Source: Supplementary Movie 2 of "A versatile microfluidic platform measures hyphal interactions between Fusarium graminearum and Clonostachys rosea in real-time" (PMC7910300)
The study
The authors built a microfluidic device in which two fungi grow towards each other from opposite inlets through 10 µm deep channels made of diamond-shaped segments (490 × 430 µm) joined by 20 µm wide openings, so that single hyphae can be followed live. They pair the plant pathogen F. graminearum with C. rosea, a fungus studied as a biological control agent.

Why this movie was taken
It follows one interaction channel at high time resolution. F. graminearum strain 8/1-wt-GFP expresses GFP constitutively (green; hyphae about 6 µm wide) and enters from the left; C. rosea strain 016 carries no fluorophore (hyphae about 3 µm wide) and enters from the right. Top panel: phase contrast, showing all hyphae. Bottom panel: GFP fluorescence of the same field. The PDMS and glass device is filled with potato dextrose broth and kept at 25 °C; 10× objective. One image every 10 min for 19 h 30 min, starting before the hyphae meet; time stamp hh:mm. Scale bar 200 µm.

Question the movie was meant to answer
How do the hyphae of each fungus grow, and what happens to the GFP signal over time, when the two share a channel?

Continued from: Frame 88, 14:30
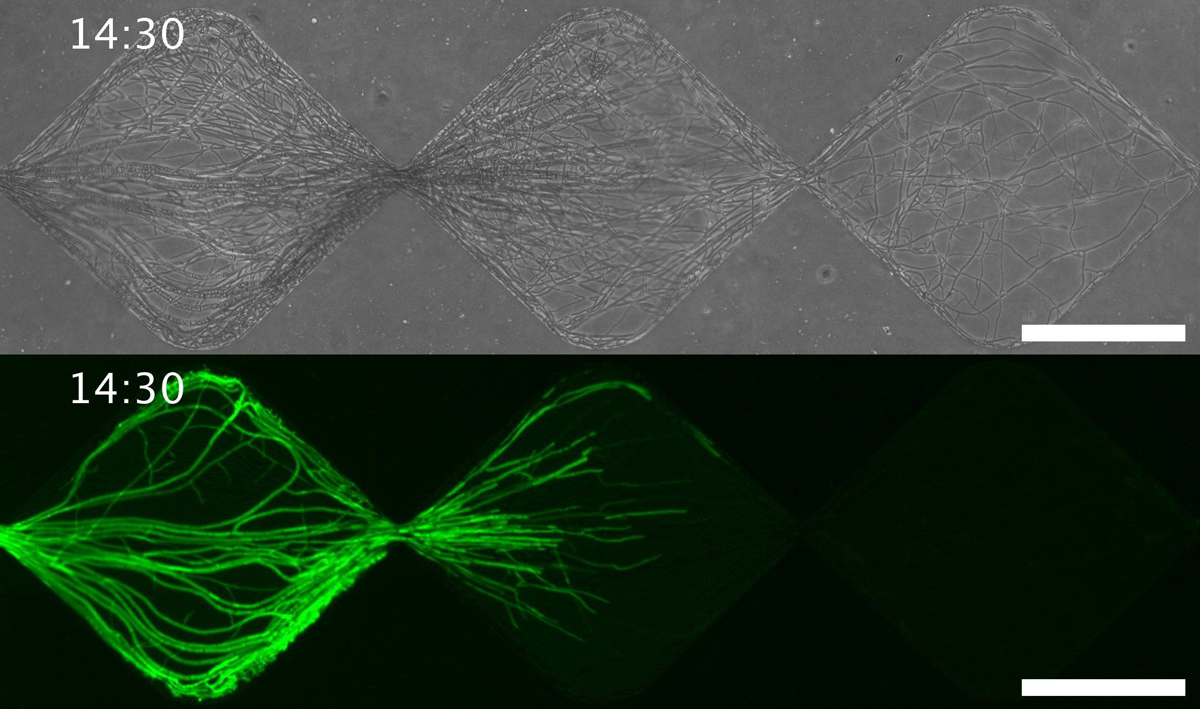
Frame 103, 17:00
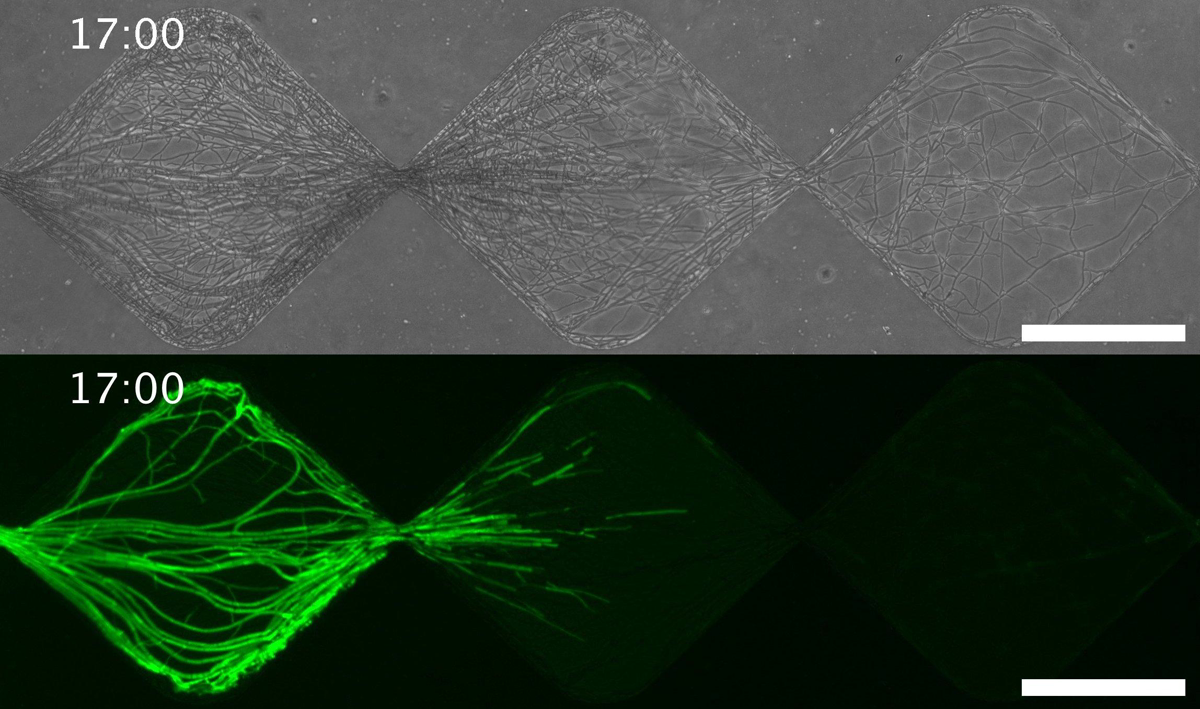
Fusarium keeps losing GFP compartment by compartment, a little faster than in the previous interval. In the middle segment, more hyphae that were continuous at 14:30 become chains of lit and dark stretches. The bright piece about 100 µm long persists some 250–350 µm past the first opening, and the already faint stretch behind it goes completely dark, leaving the piece isolated. The fan on one side of the segment dims gradually and loses most of its branches. This strengthens the case for plugged septal pores. A surviving piece cut off from the colony can probably hold its contents for a while but receives no supply.

In the first segment, main Fusarium hyphae stay bright within Clonostachys's dense mesh, though some fine laterals fade.

Fluorescence returns to Clonostachys's own network from about 15:20, far beyond where Fusarium reached and along some of the same hyphae that were faintly lit near 08:00. Because the signal came, faded and came back, a steady build-up of age-related autofluorescence alone fits poorly. Uptake of GFP or other fluorescent material released by Fusarium, carried through the connected network, is possible; a changing fluorescent metabolite of Clonostachys is another explanation.

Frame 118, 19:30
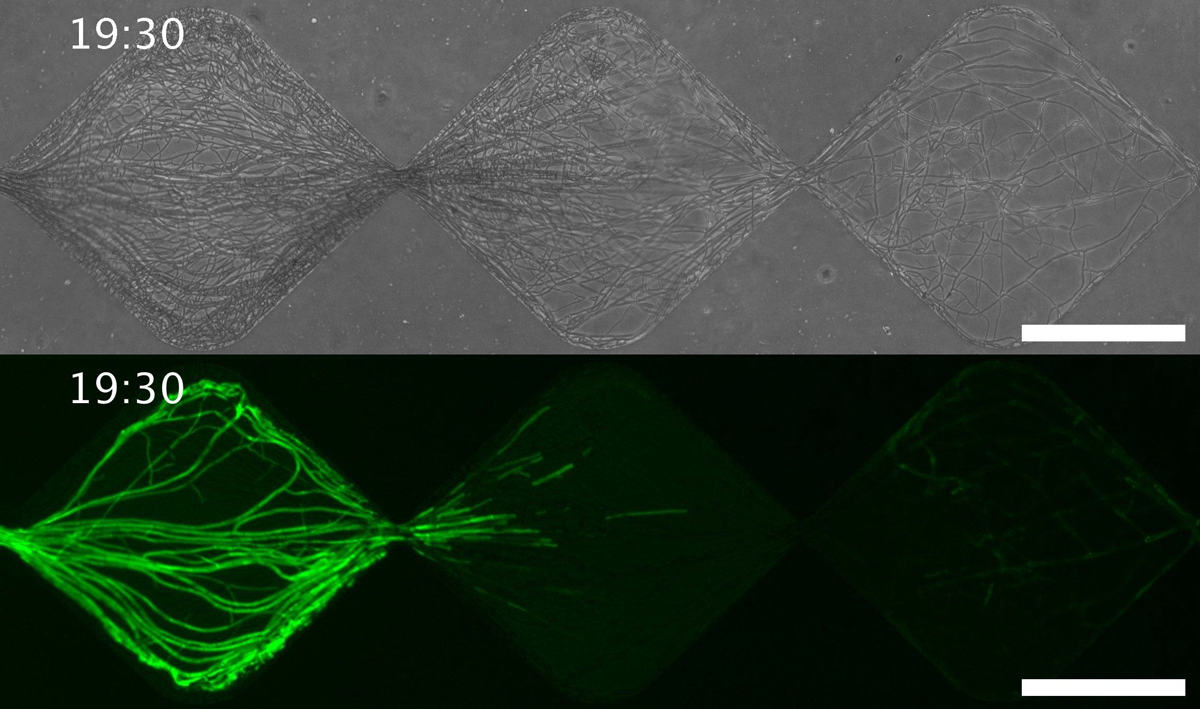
Fusarium keeps losing individual compartments in the middle segment while its first-segment trunk hyphae hold out. The hypha along one side wall loses its outer stretch mainly after about 18:20, and the fan on the opposite side fades to a few traces. The central bundle thins and dims, but its longest members still end about 190 µm past the first opening. The isolated bright piece also persists, dimmer, so a compartment cut off from supply can probably hold GFP for hours. Dark gaps near the opening show that position behind the front does not guarantee survival.

Tube outlines are hard to follow through the mesh, and no Fusarium regrowth appears. The timing fits slow, local damage after growth arrest, but cannot separate Clonostachys enzymes or toxins from starvation or acidification.

Clonostachys's own network brightens strongly, and by 19:30 the signal spreads from hyphae on the side away from Fusarium to others nearer the middle segment. It follows thin hyphae seen in phase contrast, in places no Fusarium hypha reached. The authors describe this as GFP detected in Clonostachys hyphae. Its rise after so many Fusarium compartments emptied makes uptake of released GFP plausible, but Clonostachys autofluorescence is not excluded, because no Clonostachys-only channel or emission spectrum is shown.

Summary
Both fungi extend by tip growth: turgor and vesicle supply push walled tubes forward while branches fill in behind. At 00:00 the colonies were separate. Fusarium advanced at about 6 µm/min, entered the middle segment by 01:40 and mingled with Clonostachys by 02:30. Clonostachys's leading hypha grew at about 2 µm/min or less. Fusarium reached the far opening by about 02:50, entered Clonostachys's segment after a pause, and most of its front arrested by about 03:50, still GFP-filled; the foremost tip drew back about 6 µm. Branching continued further back.

Clonostachys branches crossed the stalled pioneer from about 05:00, and from then invading hyphae lost GFP, first near the front and later compartment by compartment, while tube outlines persisted. That probably reflects leakage, proteolysis or acidification within septum-bounded compartments. Fine, GFP-free hyphae, probably Clonostachys, were inside the first segment by 07:00 and meshed it by 14:30. By 19:30 only short lit stretches remained beyond the first opening, whereas Fusarium's first-segment trunk hyphae stayed bright.

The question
The movie answers this partly. It shows growth and GFP history clearly: Fusarium grows fast and straight, bends along walls and shows no inhibition before meeting (00:00–02:30), then its front stalls. Clonostachys is slower but keeps growing, across the pioneers and back between the Fusarium hyphae (07:00, 14:30), although phase contrast alone cannot assign every fine hypha to a species. Fusarium's GFP persists through first encounters, disappears from the invading front over hours and survives in the first segment (07:00, 14:30, 19:30). Clonostachys's own network gains weak fluorescence, briefly around 08:00 and again from about 15:20.

The cause remains open. Without a Fusarium-only channel or a viability stain, Clonostachys attack cannot be separated from starvation or acidification, and GFP loss does not prove death. Against Botrytis on nutrient-covered slides, Clonostachys had only attached to and grown along its host by 72 h (PMC9225460), so loss within hours would fit diffusible agents better than penetration, if that timing carries over.

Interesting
Fusarium compartments fail out of order: by 14:30 a stretch about 100 µm long stays bright while the part behind it has faded, and it is still lit at 19:30. Plugged septa probably seal surviving compartments. I am fairly confident of the pattern, less of the mechanism. Labelled Woronin bodies, septal staining and a plugging-deficient mutant would test it.

Growth arrest precedes both the first visible crossing of the pioneer and its GFP loss by about an hour, and first-segment trunks stay bright within a dense mesh. Inhibition and emptying may be separate steps, with older hyphae more resistant. The lag is clear; the explanation is a guess. A viability dye, a pH sensor and Clonostachys culture filtrate in a Fusarium-only channel could separate them.

Clonostachys's hyphae light up, fade and light up again, far from Fusarium, while a weak glow fills the channel lumen from about the time of arrest. The authors describe the hyphal signal as GFP in Clonostachys. Leakage and uptake would link both observations, but fluorescent metabolites could too. I am confident of the two waves and only moderately of uptake. Clonostachys-only channels, unlabelled Fusarium and spectral imaging would decide.

